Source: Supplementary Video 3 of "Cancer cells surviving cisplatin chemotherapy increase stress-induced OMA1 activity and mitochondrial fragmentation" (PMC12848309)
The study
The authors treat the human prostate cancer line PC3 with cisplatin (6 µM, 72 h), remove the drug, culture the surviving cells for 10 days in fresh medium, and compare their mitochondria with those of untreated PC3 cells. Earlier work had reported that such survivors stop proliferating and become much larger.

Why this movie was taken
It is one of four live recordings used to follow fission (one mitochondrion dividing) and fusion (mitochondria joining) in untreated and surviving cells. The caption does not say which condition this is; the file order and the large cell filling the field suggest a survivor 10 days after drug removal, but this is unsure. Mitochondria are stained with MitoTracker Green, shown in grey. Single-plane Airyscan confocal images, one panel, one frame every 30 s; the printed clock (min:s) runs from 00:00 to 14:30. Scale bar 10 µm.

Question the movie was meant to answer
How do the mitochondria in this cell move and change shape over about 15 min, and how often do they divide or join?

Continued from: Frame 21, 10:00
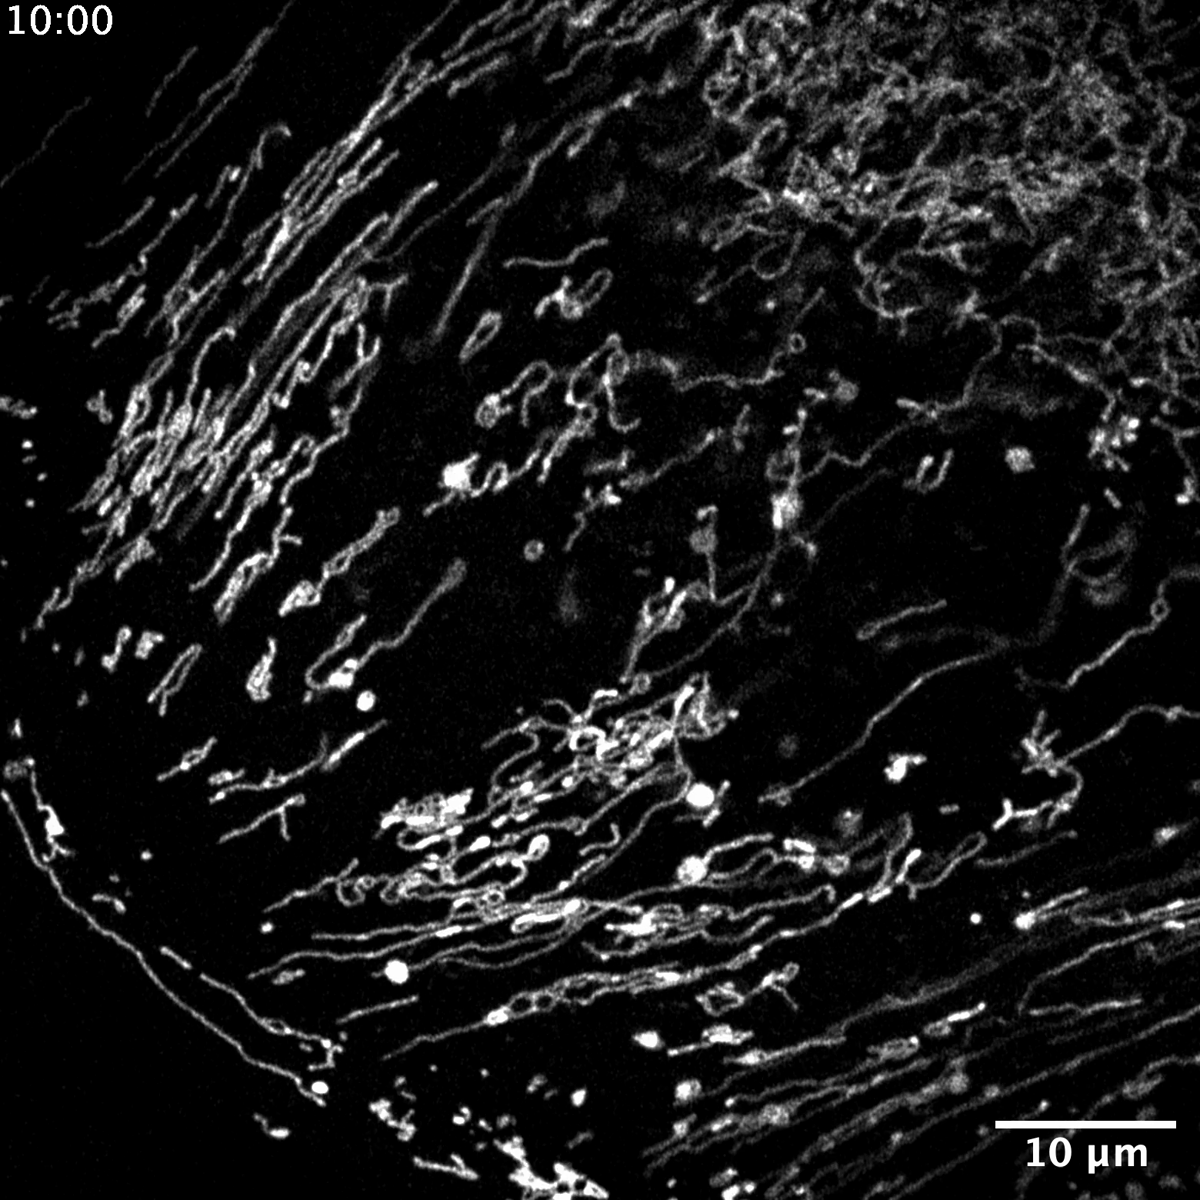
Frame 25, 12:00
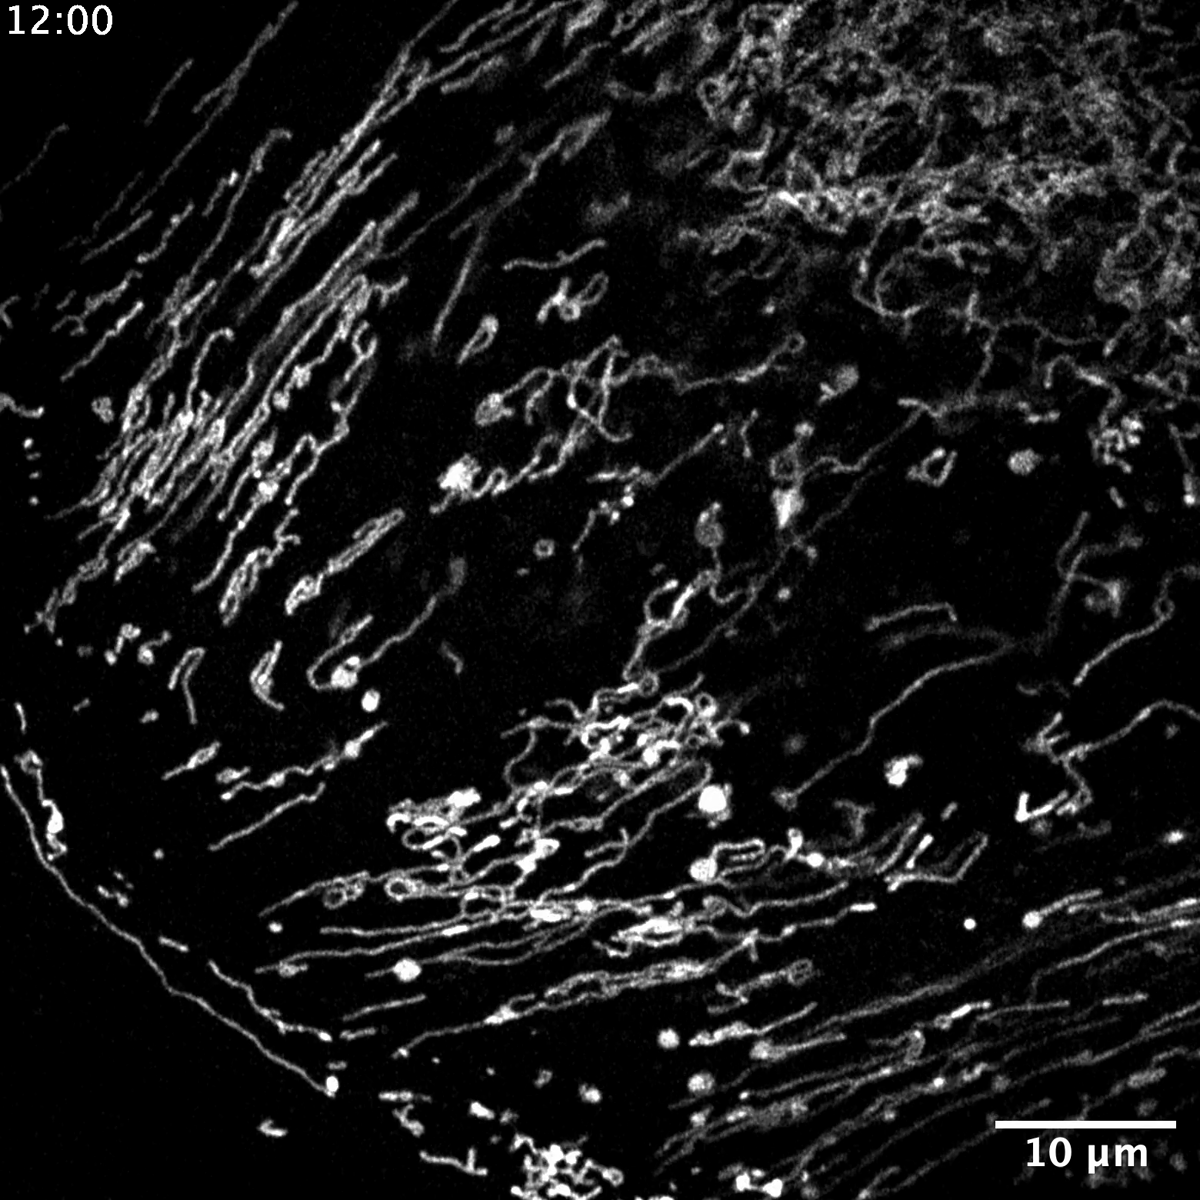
The mitochondria mostly reshape in place during these two minutes, and their connections differ in how long they last. The bridge from the looped knot to the long tubule on the inner side stays continuous through 12:00, the best-followed fusion candidate so far, although its junction slides along the long tubule. The bright Y beside it has become a V by 12:00, and its arm now only lies next to the knot.

Other links fail. The short strand from the crowded cluster to the bend of the thin tubule is gone by 11:00; that tubule still passes the compact body, with a small separate rod beside it, and the body's identity stays open. In the lower bundle, a bright rod that sat end to end between two tubules from 08:00 loses its inner partner at 12:00. It stayed clearly brighter than the tubule beyond it, so their contents probably had not mixed freely. The former partner of the bulb-ended tubule rolls into a ring by 10:30, and the tubule's free arm folds back by 11:00, widening an existing gap.

Near the dense mesh, the horseshoe tightens until its tips almost meet at 12:00, while its rounded neighbour stays round, so not every swelling reverses within minutes. Near the margin, a side-branched piece becomes a smoother, longer tubule. The upper bundle holds, with no overall shift toward fragmentation.

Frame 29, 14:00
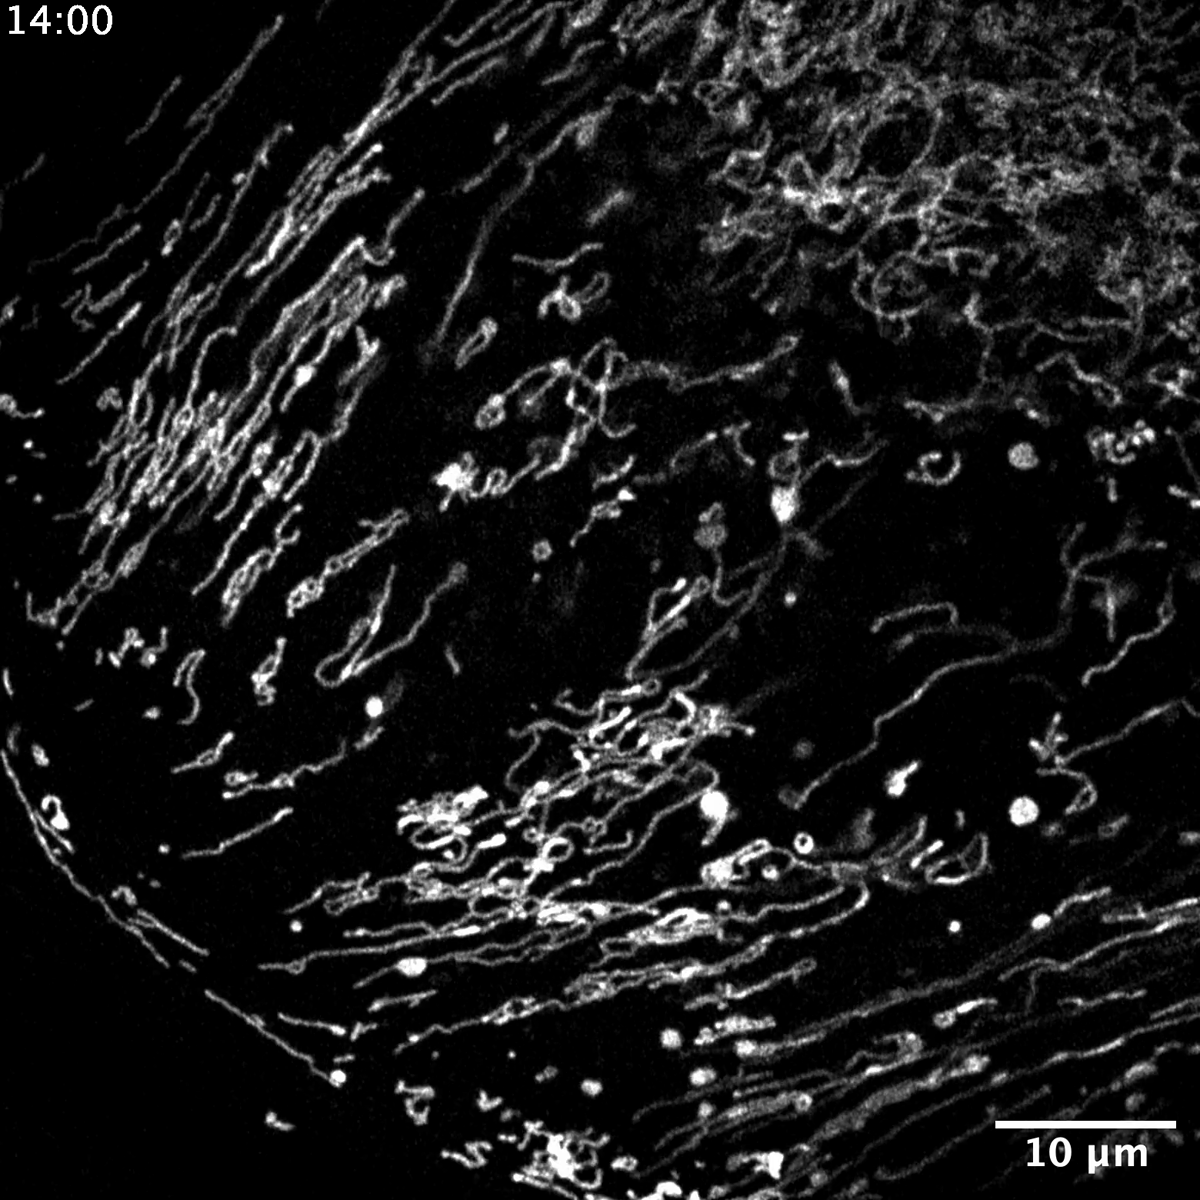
The mitochondria switch between rods and spheres on their own schedules, and two tubules at the margin now part. Toward the inner side, the bright V-shaped rod swells at its bend by 12:30, is a compact body clear of the looped knot by 13:00 and is about 1.6 µm across by 14:00, while the knot stays bridged to the long tubule. Swelling or loss of tension fits better than degradation at this speed. In the open cytoplasm, the bulb in a hooked tubule is used up by 13:00 as a new arm about 6 µm long appears within 30 s; the arm reaches about 9 µm at 13:30 and shortens again by 14:00. Its membrane was probably drawn out by a motor, and as it runs inward, dynein is possible. A small round body beside it stays compact.

The long-lived body below the cluster seems to carry a short tail by 14:00, but a separate rod lay clear of it at 12:30 and 13:00 and slid against it at 13:30, so the tail is probably that rod.

Near the dense mesh, the horseshoe opens into a C. At the margin, the inner of two parallel tubules breaks by 13:00, and the edge tubule breaks at a kink by 13:30, with a gap of about 3 µm still present at 14:00: a good fission candidate, though a stretched tubule could also snap. The upper bundle holds.

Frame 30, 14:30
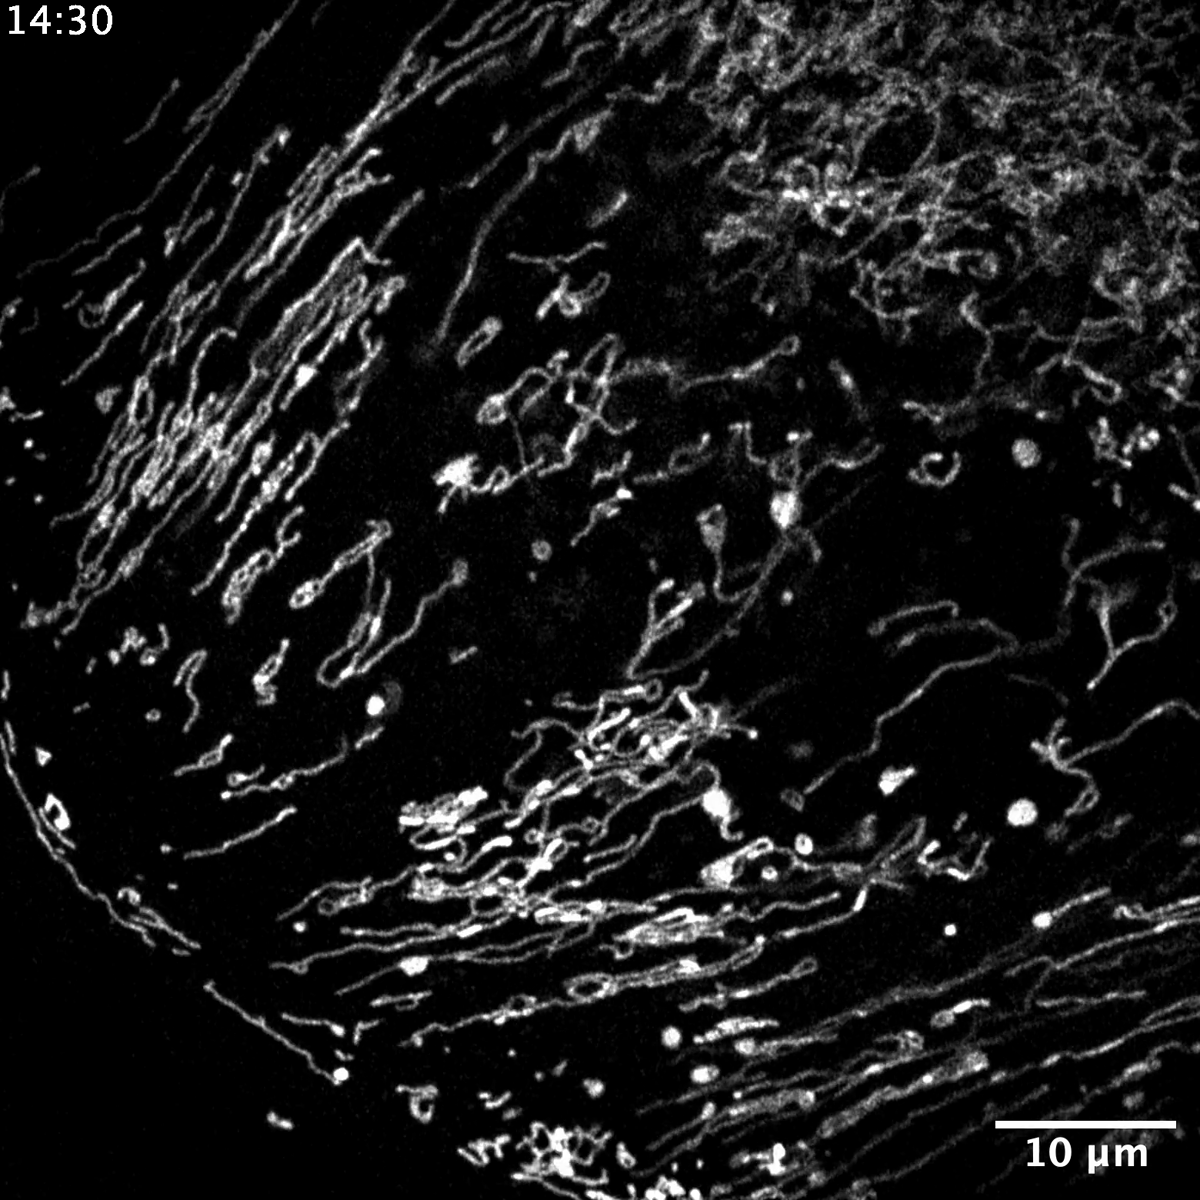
The cell ends the recording still remaking contacts, with no net shift toward fragments or a fused network. In the open cytoplasm toward the dense mesh, a branch tip that was lengthening at 14:00 now reaches a neighbouring tubule and forms a sharp Y, as if tugging on it, so motor pulling has probably brought these partners together. Two new thin tubules also bridge neighbours: one crosses about 3 µm inside the looped network, the other runs from the hairpin to a nearby rod. Fusion cannot be judged from this last frame.

A round bulb in the open cytoplasm stretches into a funnel leading into its stalk, as it did briefly at 13:30, again more like reversible swelling than degradation. The rod lying against the body below the crowded cluster has bent into a hook while the body hardly changes, so it says little about what the body is. The edge tubule's gap has widened to nearly 4 µm, supporting a real break, and in the lower bundle a tubule remains clear of the round end-body it parted from at 13:00.

A loose rod turns by roughly 90° almost in place, so it is probably untethered, unlike the upper bundle, which holds throughout. The lower bundle keeps its direction, but its tubules have rearranged. Single-plane views give candidate events, not reliable rates.

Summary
This cell maintains its mitochondria as a tubular, branched population by moving, stretching, joining and cutting individual members, while the overall layout holds. The upper parallel bundle, probably held by microtubules and organelle contacts, keeps its place from 00:00 to 14:30; the lower bundle keeps its direction, but its tubules slide and rearrange. Looser mitochondria do most of the remodelling.

At the margin, a growing tip closes a 6 µm gap by 01:30–02:00 to make one edge tubule, over 20 µm long at 04:00, which breaks by 13:30 and gapes nearly 4 µm at 14:30. A long tubule on the inner side breaks by 02:30. A branch grows at just under 0.1 µm/s (03:00–03:30) and retracts by 05:30; a round body is probably drawn out into a rod at 06:30, which runs about 11 µm outward by 08:00, up to 0.2 µm/s, as expected of kinesin. Single mitochondria also switch between tubule and sphere within minutes, as in the V-shaped rod that rounds up at 12:30–13:00. Nothing suggests net fragmentation or hyperfusion.

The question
The movie answers this partly. Movement and shape change are clear: the upper bundle stays, while loose mitochondria run, extend, turn and round up (06:30–08:00, 12:00–14:30). Frequency is not. I noted about eight fission candidates (around 01:00, 02:30, 03:30, 06:30, 12:00, two near 13:00, and 13:30) and about five fusion candidates (02:00, 06:00, 08:00, 10:00, 14:30), without a systematic count. The 13:30 edge break and the 02:30 break are the best supported. The 10:00 bridge is the best-followed join, continuous to 14:30; the rod joined at 08:00 parts by 14:00, and the 06:00 join lasted under a minute. One plane, 30 s gaps and no content-mixing assay prevent reliable rates, and this recording contains no untreated cell.

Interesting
1. Spheres form and reopen on independent schedules, even between neighbours. One hooked mitochondrion near the dense mesh rounds and reopens repeatedly between 02:00 and 10:00. This could reflect local swelling or loss of membrane tension. I am confident of the reversibility, but not of the cause. Illumination could contribute, although light-induced pearling in fibroblasts appeared with red dyes and not with MitoTracker Green (PMC11853634). The long-lived body below the cluster may still be lysosomal. Test with a lysosome marker, a potential dye such as TMRM, matrix calcium imaging and lower light dose.

2. Connections are often brief: a bright rod, free at 05:30, sits end to end between two tubules from 08:00 to 11:30 and has lost its inner partner at 12:00. This could be kiss-and-run fusion, reported in HeLa cells (PMC3359327), or mere contact; the rod stays clearly brighter than the tubule beyond it, which leans toward contact. Confidence is low. Matrix photoactivatable GFP, with mitofusin or OPA1 knockdown, would separate them.

3. Thin tubules become more numerous in the outer cytoplasm beyond the upper bundle from 00:00 to 12:00, with visible length in that strip up by about a third. The cell may be supplying its periphery, or the focal plane or cell may have shifted. Confidence is low to moderate. Volumetric imaging with labelled microtubules and plasma membrane, plus kinesin-1 inhibition, would test this.

